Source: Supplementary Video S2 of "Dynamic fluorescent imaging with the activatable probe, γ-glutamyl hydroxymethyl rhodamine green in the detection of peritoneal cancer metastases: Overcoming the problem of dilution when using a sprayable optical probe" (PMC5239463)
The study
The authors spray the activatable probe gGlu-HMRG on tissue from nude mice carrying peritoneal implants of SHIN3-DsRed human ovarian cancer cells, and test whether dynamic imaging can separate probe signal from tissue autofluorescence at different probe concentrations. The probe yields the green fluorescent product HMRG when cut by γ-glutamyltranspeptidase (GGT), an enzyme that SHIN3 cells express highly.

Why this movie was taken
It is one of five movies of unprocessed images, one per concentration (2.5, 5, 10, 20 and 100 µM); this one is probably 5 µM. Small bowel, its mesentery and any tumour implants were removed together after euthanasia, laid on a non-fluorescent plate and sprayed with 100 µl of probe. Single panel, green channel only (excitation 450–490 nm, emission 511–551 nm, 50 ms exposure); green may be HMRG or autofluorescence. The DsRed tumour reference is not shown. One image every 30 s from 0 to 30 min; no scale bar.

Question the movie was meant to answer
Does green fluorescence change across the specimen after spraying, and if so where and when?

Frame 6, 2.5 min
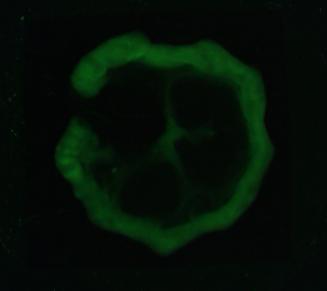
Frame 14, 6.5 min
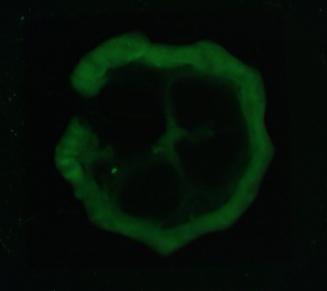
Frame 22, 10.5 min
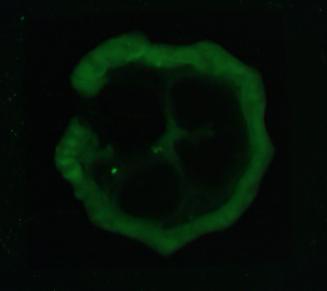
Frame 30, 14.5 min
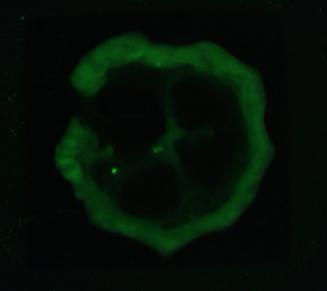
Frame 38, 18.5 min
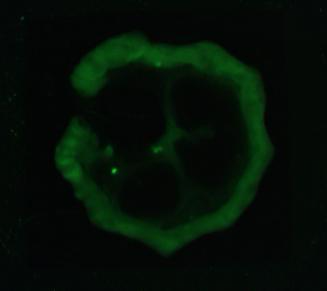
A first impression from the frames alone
Site clocks follow apparent site size: the two point-like sites finish early, the junction is intermediate, and the broad tag is slowest. Seen: the first focus and the upper-border point are the smallest sites. Both made half their gain by about 8 to 9 min and were near a plateau by about 20 min. The multi-point junction patch reached half gain at about 13 min, and the broader tag tip at about 17 to 18 min; both were still rising at 30 min. The two early sites differ strongly in brightness yet share a time course, so final HMRG brightness alone does not set the clock. Established: penetration time by diffusion grows steeply with tissue depth. Inference: probe penetration into each deposit, rather than GGT level alone, may set the time constant. If so, kinetics would report deposit thickness or coverage, and a fixed-time threshold would miss thick or covered deposits. With only four sites, this is a hypothesis.

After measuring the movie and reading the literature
Spot size does not set tumour lighting-up time
In one movie the smaller tumour spots lit up before the broader ones after spraying, but across 39 spots in five movies size did not predict timing, and some of the tiniest spots were among the last to light.

The size rule fails outside this movie, and its proposed cause cannot be tested here: no file gives depth, GGT or wetting.

In the main movie, four places turn green at different times, and this is real. The movie is unsaturated and steady after the first frame. The mesenteric focus reaches half its gain at 7.7 min, the junction at about 12.5 and the tag tip at 18. The upper-border point lies on autofluorescent bowel; its half-time is 8.8 to 13 min depending on background, about 12 with a local ring. So it does not clearly share the focus's clock, and it starts later. The tag is not merely slower: it stays dark for about 6 min. The size order is perfect with one area definition and weaker with others. The paper's DsRed image supports the order, with the tag largest and the focus dimmest (Fig. 3). It also shows two foci on the bowel limb where green scarcely changes.

I measured 39 foci in all five movies. None of the three other movies with enough foci repeats the rule: larger was slower in 31 pairs and faster in 34 at 2.5 uM, 2 v 8 at 20 uM, and 40 v 78 at 100 uM. The lone 10 uM pair agrees with the rule. Pooled within movies, rho is -0.16 (p=0.36), and no choice of area, timing or saturation filter makes it positive. A true correlation of 0.5 would have been found with 93% power; one of 0.3 only with 55%. At 100 uM the three latest foci are tiny, while the largest DsRed mass is intermediate. Against my reading, some large foci at 2.5 and 100 uM are also late, and clipping exaggerates the 100 uM trend.

What is seen across the foci is that early onset goes with early half-time (rho 0.90). I infer that local access to liquid matters most, since a thick but exposed deposit should light at its surface at once. The evidence is weak: neighbours shared timing significantly in only one of four movies. Enzyme variation and burial under tissue remain open.

The source paper plots averages and an early spread (Figs 8, 12, S1-S3, S5), and mentions uneven probe distribution and WIR as a possible GGT marker. Size-dependent penetration is already modelled for intraperitoneal drugs (PMC8240979). What is left is modest: in these specimens focus timing varies widely without following apparent size.

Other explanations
1. Size- or thickness-limited penetration (first reader). For: main order; DsRed tag largest and focus dimmest; single 10 uM pair; large late foci at 2.5 uM. Against: 0 of 3 other rank-testable movies; pairs 73 larger-slower v 120 larger-faster in those three. A 6 min silent period is not expected of a thick but exposed deposit, whose surface should light at once (inference). As a general size rule 0.08.
2. GGT level or viability per deposit. For: the authors suggest wash-in rate may reflect GGT. Against: one cell line; low rate alone gives a slow rise, not a flat delay (inference). Not tested. 0.25.
3. Artefact (baseline, compression, clipping, bowel motion). Against: main unsaturated and steady; the result survives dropping clipped foci (rho -0.04, n=23). For: it accounts for the 8-9 min border value; clipping shortens some large-focus t50 at 100 uM, which exaggerates the opposite trend; green area itself depends on brightness and blur. 0.05 for the main order.
4. Incomplete curves: tag and junction have not plateaued, so their t50 are lower bounds; order unchanged.
5. HMRG spreading from neighbours: gain centroids move only about 1-2 px; minor.

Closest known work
Nearest: PMC5239463 (source, opened): same movies; averaged kinetics, 5-min spread (Fig. 12), uneven probe distribution and WIR-GGT suggested. Left over: per-focus times and the absence of a size rule.
PMC8240979 (opened passages): model of intraperitoneal drug in nodules, 2-4 mm better penetrated than 10-20 mm; same principle as the first reader's idea, different agent, scale and mechanism (pressure-driven outflow).
PMC5617415 (opened passages): same probe, SHIN3 foci, kinetic maps, per-nodule intensities; no timing v size in the passages read.
PMC5503628, PMC6267600: gGlu-HMRG kinetics after removal, and with temperature/freezing; passages only, no per-focus size.
PMC4499838: time-dependent rise in breast lesions; GGT knock-down blocks it in cells; passages only.
PMC6691768: review; tumours <1 mm seen as early as 30 s.
PMC4382686, PMC8417470: search results only, not opened.

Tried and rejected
Area at 35, 50, 65% of peak or fixed +30, against mask t50, core t50 and time to +15 grey, with and without clipped foci: pooled rho -0.04 to -0.24, none significant. Main-movie rho varied 0.0-1.0 over these choices. t10 and end slope v area: no positive pooled relation. Peak gain v t50: rho -0.17, p=0.31. Spatial clustering of timing: significant in 1 of 4 movies tested. Dose: no monotonic trend of median t50, about 11-12 min at 2.5, 5, 20 and 100 uM; the 10 uM pair is 14-16 min. Half-time gradients inside sites are near the blur and were not pursued. Controls: the method recovers the obvious fast focus and slow tag; simulated power 0.93 at rho 0.5, 0.55 at rho 0.3.

